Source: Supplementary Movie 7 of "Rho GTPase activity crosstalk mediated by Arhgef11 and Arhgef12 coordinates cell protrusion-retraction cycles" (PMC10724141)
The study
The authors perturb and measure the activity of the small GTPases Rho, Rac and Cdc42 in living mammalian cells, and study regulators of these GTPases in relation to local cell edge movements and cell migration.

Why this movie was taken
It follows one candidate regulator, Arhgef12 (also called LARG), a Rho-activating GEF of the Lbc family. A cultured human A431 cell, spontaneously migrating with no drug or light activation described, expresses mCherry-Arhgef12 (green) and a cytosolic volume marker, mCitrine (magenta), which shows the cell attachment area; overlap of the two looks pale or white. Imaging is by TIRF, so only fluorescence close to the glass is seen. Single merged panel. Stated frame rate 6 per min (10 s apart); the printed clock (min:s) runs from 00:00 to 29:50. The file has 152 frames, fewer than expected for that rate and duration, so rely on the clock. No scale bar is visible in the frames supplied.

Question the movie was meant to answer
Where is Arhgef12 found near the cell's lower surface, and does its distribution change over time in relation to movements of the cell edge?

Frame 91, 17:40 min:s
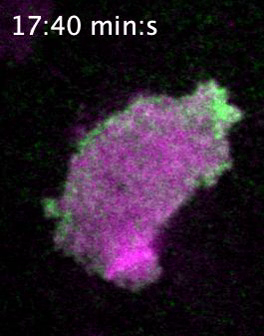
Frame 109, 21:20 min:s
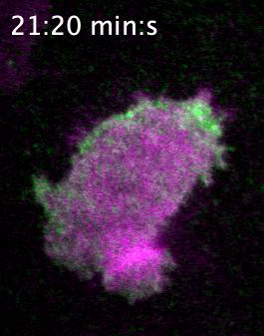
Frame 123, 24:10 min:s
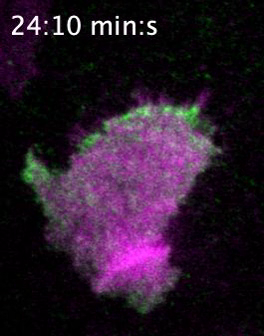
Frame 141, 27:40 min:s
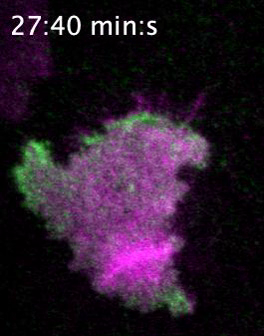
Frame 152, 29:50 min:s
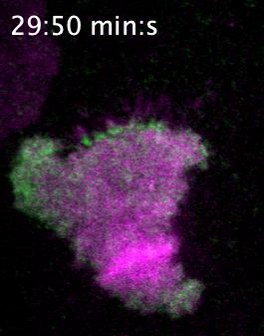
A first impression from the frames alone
Arhgef12 stays on the withdrawing body edge and is almost absent from its retraction fibres. Seen: mCitrine-filled spikes project beyond the crown and the former lobe tip while the Arhgef12 band ends at their base. Established: retraction fibres are membrane tubes with little volume, so a protein bound uniformly to plasma membrane should be relatively strong there against a cytosolic marker. The summary notes that the Rho sensor lines such fibres in another cell of the study. Inference: Arhgef12 probably binds a body-cortex structure or lipid domain that the fibres lack, or is cleared from them, so active Rho in fibres may come from another GEF or remain after Arhgef12 leaves. A few side-corner spikes are briefly Arhgef12-rich (around frame 104), so exclusion is not absolute.

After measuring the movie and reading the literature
Rho activator leaves most of each retraction fibre
In the one cell filmed, as the edge pulls back the Rho activator Arhgef12 moves back with it and nearly disappears from the shafts of the thin cytoplasm-filled threads left behind; what causes this is untested.

The tests that would settle the cause could not be run: no membrane marker, no Rac or Rho sensor in the same cell, and no second Arhgef12 cell.

When the crown and upper-right lobe of this A431 cell withdraw, they leave straight threads whose outer limit stays fixed while the body edge moves away, as retraction fibres do. In 4 of 4 threads examined, the shafts contain the cytosolic marker but almost no Arhgef12. The gap between the two outer limits at the crown grows from 2 to 22 pixels between frames 96 and 152. Arhgef12 per unit marker on the threads is 0.08, against about 0.45 in the interior and about 1 at the edge; signal added artificially at the interior ratio was recovered. Bleed-through and channel offset do not explain this.

The positions that become threads began rich in Arhgef12 (1.2-1.35 at frame 99) and lost most of it as the edge passed (0.08-0.23 by frame 129), while the marker remained. So Arhgef12 departs with the edge.

Several measurements go the other way. The faint outer tips are not clearly depleted. Frames 120-128 still read above interior, because the zone contains edge. Two automatic measures, which mix edge with fibres, do not show depletion.

In Movie 6 the sister protein Arhgef11 repeats the loss in 1 of 2 regions, from 1.7 to about 0.1 of interior; the other region stays rich until it fades. In Movie 5 one area vacated by a lobe keeps Rho sensor at 4-7.6 times interior for more than ten minutes, but that mask was chosen on bright green. Rac sensor threads give mixed values.

The first reader's interpretation is partly supported: loss is seen; what holds Arhgef12 at the edge is untested. The paper's finding that Rac recruits Arhgef12, depending on the PH domain, makes loss of Rac recruitment a simple candidate; size exclusion from thin tubes is also possible. That fibre Rho persists without this GEF rests on two separately filmed cells.

The source paper, the nearest work opened, shows Arhgef12 following the edge in Fig. 5c but does not mention fibres in the passages found. Supplementary Fig. 5 was read only as text. Exclusion of membrane proteins from thin protrusions is known in kind, for example Piezo1 (abstract opening only).

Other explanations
(a) Weak mCherry or black-level clipping: the injection test recovers the expected level; about 4%. Clipping is heavier in Movie 6, where no injection test was run.
(b) Bleed-through or channel offset: a neighbouring cell with mCitrine 36 has green only 1 above background; offset 1-2 px against a 22 px gap; about 2%.
(c) Local mCherry bleaching in fibres: interior green is nearly stable (70 to 66) and the drop follows edge passage; not tested directly; about 5%.
(d) Fibres lifted out of the TIRF field: would dim mCitrine as well (established optics); about 2%.
(e) Size exclusion of a large fusion protein from thin tubes: not excluded; fits values below interior; about 30% as main cause.
(f) A cortex or lipid domain absent from fibres (first reader): not tested; about 25%.

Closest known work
Nearest opened: PMC10724141 (source): same constructs and cells; Arhgef11/12 enriched at the edge, recruited by Rac, with Rho later. Left as new: the GEF is lost from retraction-fibre shafts as they form. PMC4766498 (opened by keyword): fibroblast edge retraction forms retraction fibres while RhoA/Rac1/Cdc42 FRET is mapped; no GEF position, and no fibre activity in the passages seen. PMC12799961 (opened by keyword): TIRF of EGF-driven LARG membrane localization; no fibres in the passages seen. Not opened, abstract opening only: PMC9719557, Piezo1 depleted from curved protrusions such as filopodia, the same kind of exclusion in another protein; PMC12651897, GNAO1-B localizes to retraction fibres, the opposite case. Seven searches found no report for Arhgef12 or Arhgef11, in openly licensed abstracts only.

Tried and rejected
Vacated-area metric: gave 0.9-1.0 times interior for Arhgef12 (no depletion), 0.3-0.5 for Arhgef11, 1.2-3.7 for the Rac sensor and about 10 for Rho; it mixes edge, haze and new protrusions with fibres, so it is not a fibre measure, but it does not support the claim for Arhgef12. Automatic ridge detector: 0.06-3 times interior for Arhgef12 and 1.1-5.3 for Arhgef11, with edge spikes and specks included; it does not by itself show depletion. The claim rests on masks placed by mCitrine in a hand-chosen zone and followed through time.

